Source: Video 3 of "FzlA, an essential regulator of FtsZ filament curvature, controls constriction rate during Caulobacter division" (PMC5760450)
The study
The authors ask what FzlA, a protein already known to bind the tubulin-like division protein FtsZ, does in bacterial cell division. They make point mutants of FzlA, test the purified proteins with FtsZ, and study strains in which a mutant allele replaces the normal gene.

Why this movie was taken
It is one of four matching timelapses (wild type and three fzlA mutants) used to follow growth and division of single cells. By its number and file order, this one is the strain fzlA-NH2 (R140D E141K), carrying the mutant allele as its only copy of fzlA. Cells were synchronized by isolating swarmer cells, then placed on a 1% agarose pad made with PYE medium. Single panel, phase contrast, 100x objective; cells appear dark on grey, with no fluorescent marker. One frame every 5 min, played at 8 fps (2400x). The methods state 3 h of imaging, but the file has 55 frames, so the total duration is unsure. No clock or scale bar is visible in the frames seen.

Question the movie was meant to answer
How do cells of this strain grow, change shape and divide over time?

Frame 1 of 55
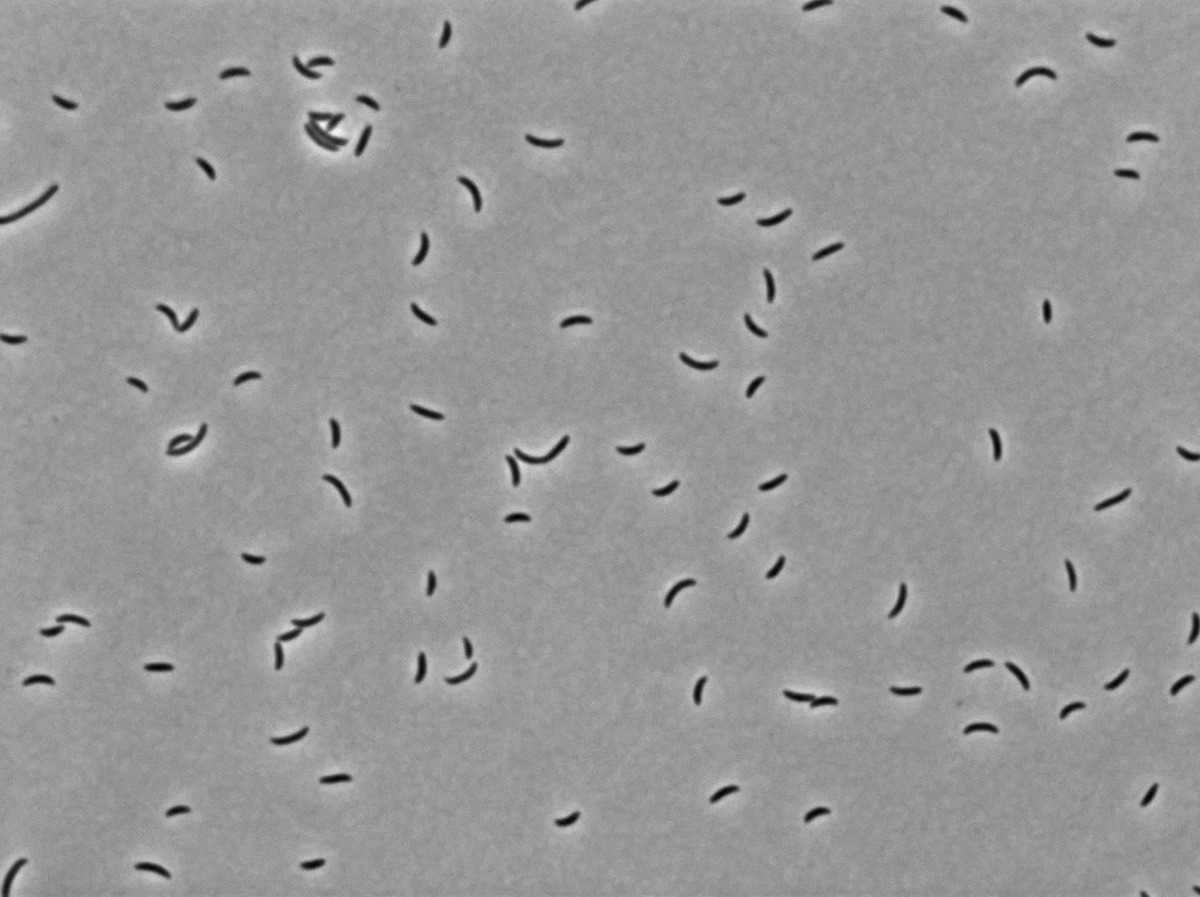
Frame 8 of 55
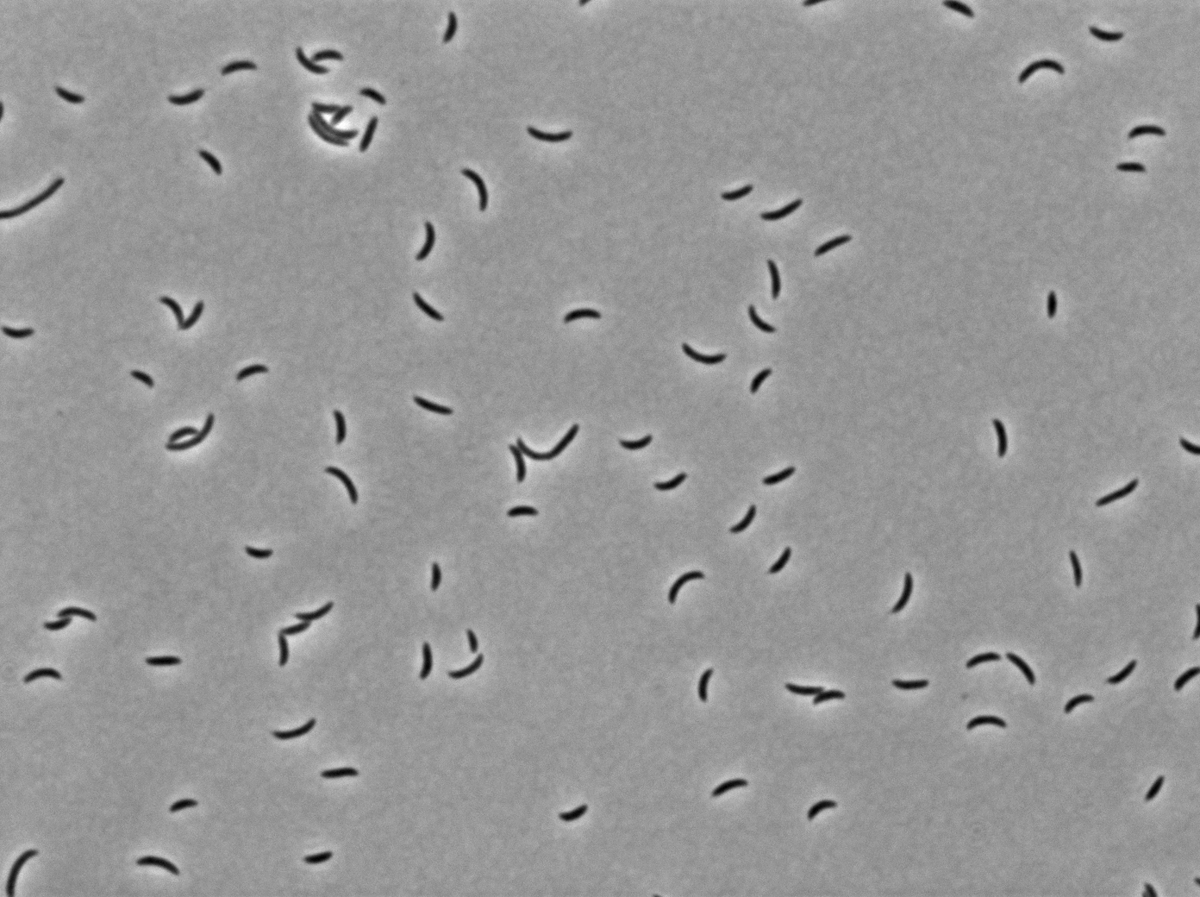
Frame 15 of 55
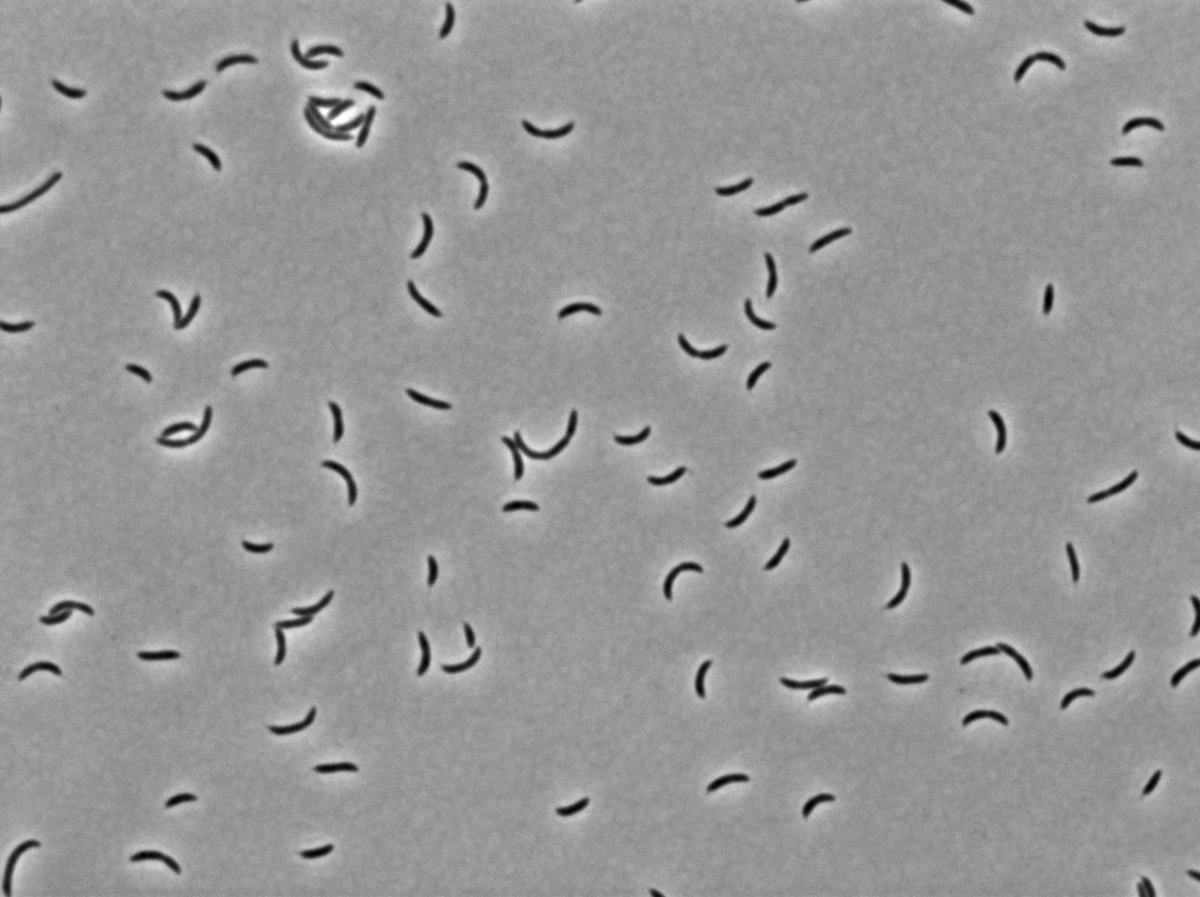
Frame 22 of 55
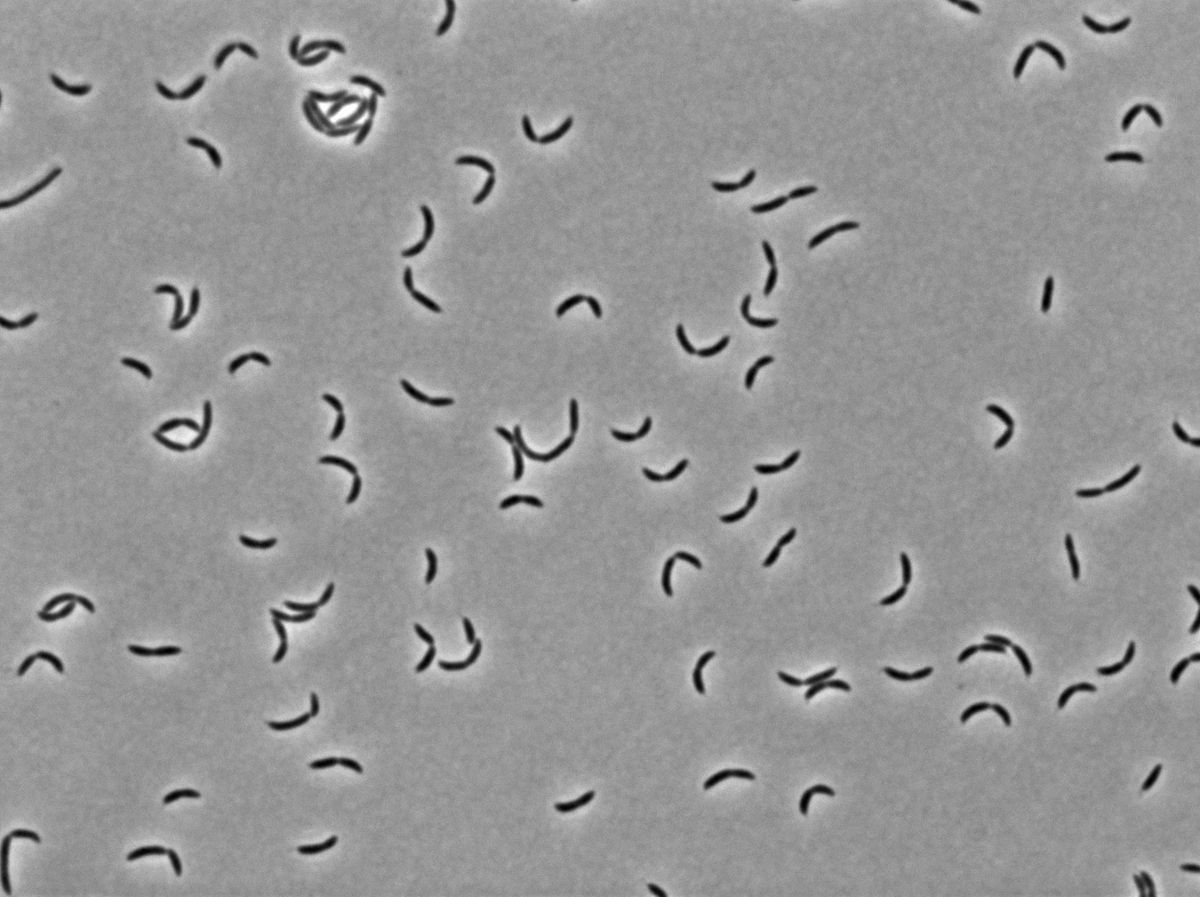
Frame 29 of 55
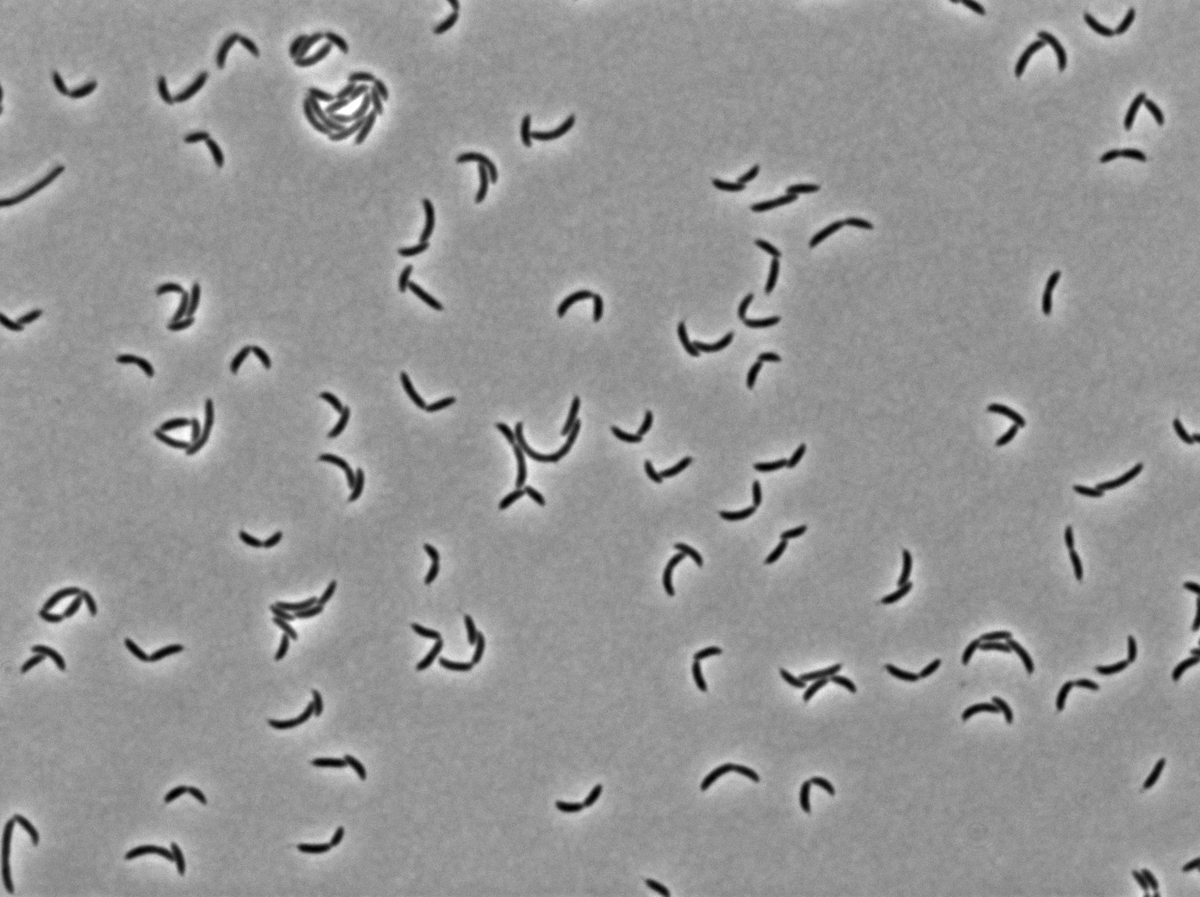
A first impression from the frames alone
Waists start nearly on time but deepen slowly in fzlA R140D E141K. Frames: cells elongate normally, shallow waists appear by about frame 15, and most cells stay notched and folded for many frames before their halves part. The earlier notes measured about 40 min from first detectable waist to half depth, against about 23 min in the matching wild type and 25 min in the other two mutants, while growth was only modestly slower. Known: FzlA binds FtsZ, and FtsZ directs septal wall synthesis. Inference: this mutant mainly weakens the inward-synthesis step, not site selection or initiation. It is the main strain effect and is probably what the authors were after, so it is strong but not unforeseen.

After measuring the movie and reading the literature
FzlA mutant pinches late and slowly
Bacteria carrying this altered division protein take nearly twice as long as normal cells to pinch halfway through, more than their slower growth seems to explain, and they also start pinching later; the source paper already reports both.

Caulobacter cells divide by drawing in a waist while still elongating. The first reader said that in fzlA-NH2 the waist starts nearly on time but deepens slowly. The second half holds, the first does not, and the paper reports the correct version of both. Z-ring state, wall synthesis and repeat pads could not be tested here.

I tracked isolated cells in all four movies and measured waist darkness relative to its flanks; the number follows the visible notch in sampled cells. From a just-detectable waist to half depth took a median 37 min in NH2, 20 in wild type, and 24 in each other mutant. All 56 of 56 NH2 cells were slower than the wild-type median and 44 of 56 exceeded its 95th percentile. Only 2 of 56 exceeded the 95th percentile of NH3, which has a slow tail, though 54 of 56 exceeded its median. The result holds in every quadrant of the field and for five threshold pairs.

Slow growth is the main rival. NH2 cells grow about 22% more slowly during constriction. After adjusting for that and birth length, constriction still takes 1.6 times as long as in wild type and 1.3-1.4 times as long as in the sister mutants. Growth ranges barely overlap, so this is partly extrapolation, and the paper's own normalised ratio is about equal in all three mutants. Constriction-specific slowing against wild type is well supported; a normalised excess over the other mutants is less certain.

Onset is late: 70 min in NH2, 56 in wild type, 47-48 in the others. It is an overlapping shift: 45 of 58 NH2 cells start after the wild-type median, 17 of 58 after its 95th percentile. Adjusting for growth alone nearly removes it (1.06); including birth length leaves 1.34. The inference that initiation is spared fails. Weak septal synthesis is a plausible but unseen cause, and site selection was not measured. Lingering folded pairs are not diagnostic, since wild-type daughters also stay hinged.

The paper was built around this. Fig. 6 gives 13.6 and 9.3 nm/min for wild type and NH2 and normalises to elongation. Fig. S15 plots longer constriction and pre-constriction times in NH2, which the authors call delayed onset. Fig. 7 draws the model.

I also asked whether slowing is concentrated early. The early stage's share rises only from 0.32 to about 0.35 in the mutants, and the later stage is slowed as well. That is at most a weak lead.

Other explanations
1. Slower growth alone. For: NH2 grows about 22% slower during constriction. Against: excess survives adjustment, and within strains duration hardly depends on growth (r -0.08 to -0.23). Sole cause about 4%; a contributor.
2. Larger birth size. For: birth length 30.8 vs 26.0 px in WT. Against: UN1 and NH3 are as long but fast; size-matched medians 38.7 min (25 NH2 cells) vs 20.4 (37 WT cells). About 1%.
3. Artefact or one unusual pad. Against: focus, frames, quadrants and thresholds all agree, and the paper's larger sample agrees. A pad or temperature difference in this movie cannot be excluded. About 4%.
4. Slow daughter release only. Against: the first step, 0.9 to 0.8, already takes 13.0 vs 6.4 min. My timing of release was too scattered to use. About 2%.
5. Impaired divisome activation delaying onset and slowing constriction together: compatible, and preferred to "initiation normal"; not separately testable here.

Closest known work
Nearest: PMC5760450 (source paper, opened). Same strain, movies and measurement; reports slow constriction, its normalisation and delayed onset. Nothing of the main claim is left as new.
PMC8262945 (opened at FzlA passages): GroESL supports FtsA and FzlA; calls FzlA a constriction regulator; no NH2 kinetics in the passages read.
PMC8429850 (opened at FzlA passages): FtsZ-dependent midcell elongation; cites the source paper and leaves FzlA's role in that phase open.
A later study from the same laboratory linking FzlA to FtsW/FtsI is recalled but was not retrieved: a lead only.

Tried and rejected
Stage-specific slowing: tested on the share of time per stage; the effect was very small and the later stage is slowed too, so an earlier reading that the delay sits mainly in the first stage is withdrawn. Timing of daughter release: medians 32-97 min with huge spread, unusable. Growth and size adjustment meant to remove the effect did not. Waist depths below 0.3 not interpreted: blur, and 39 NH2 cells reached that step against 56 for earlier ones. First regression run failed on a syntax error, rerun as a check.

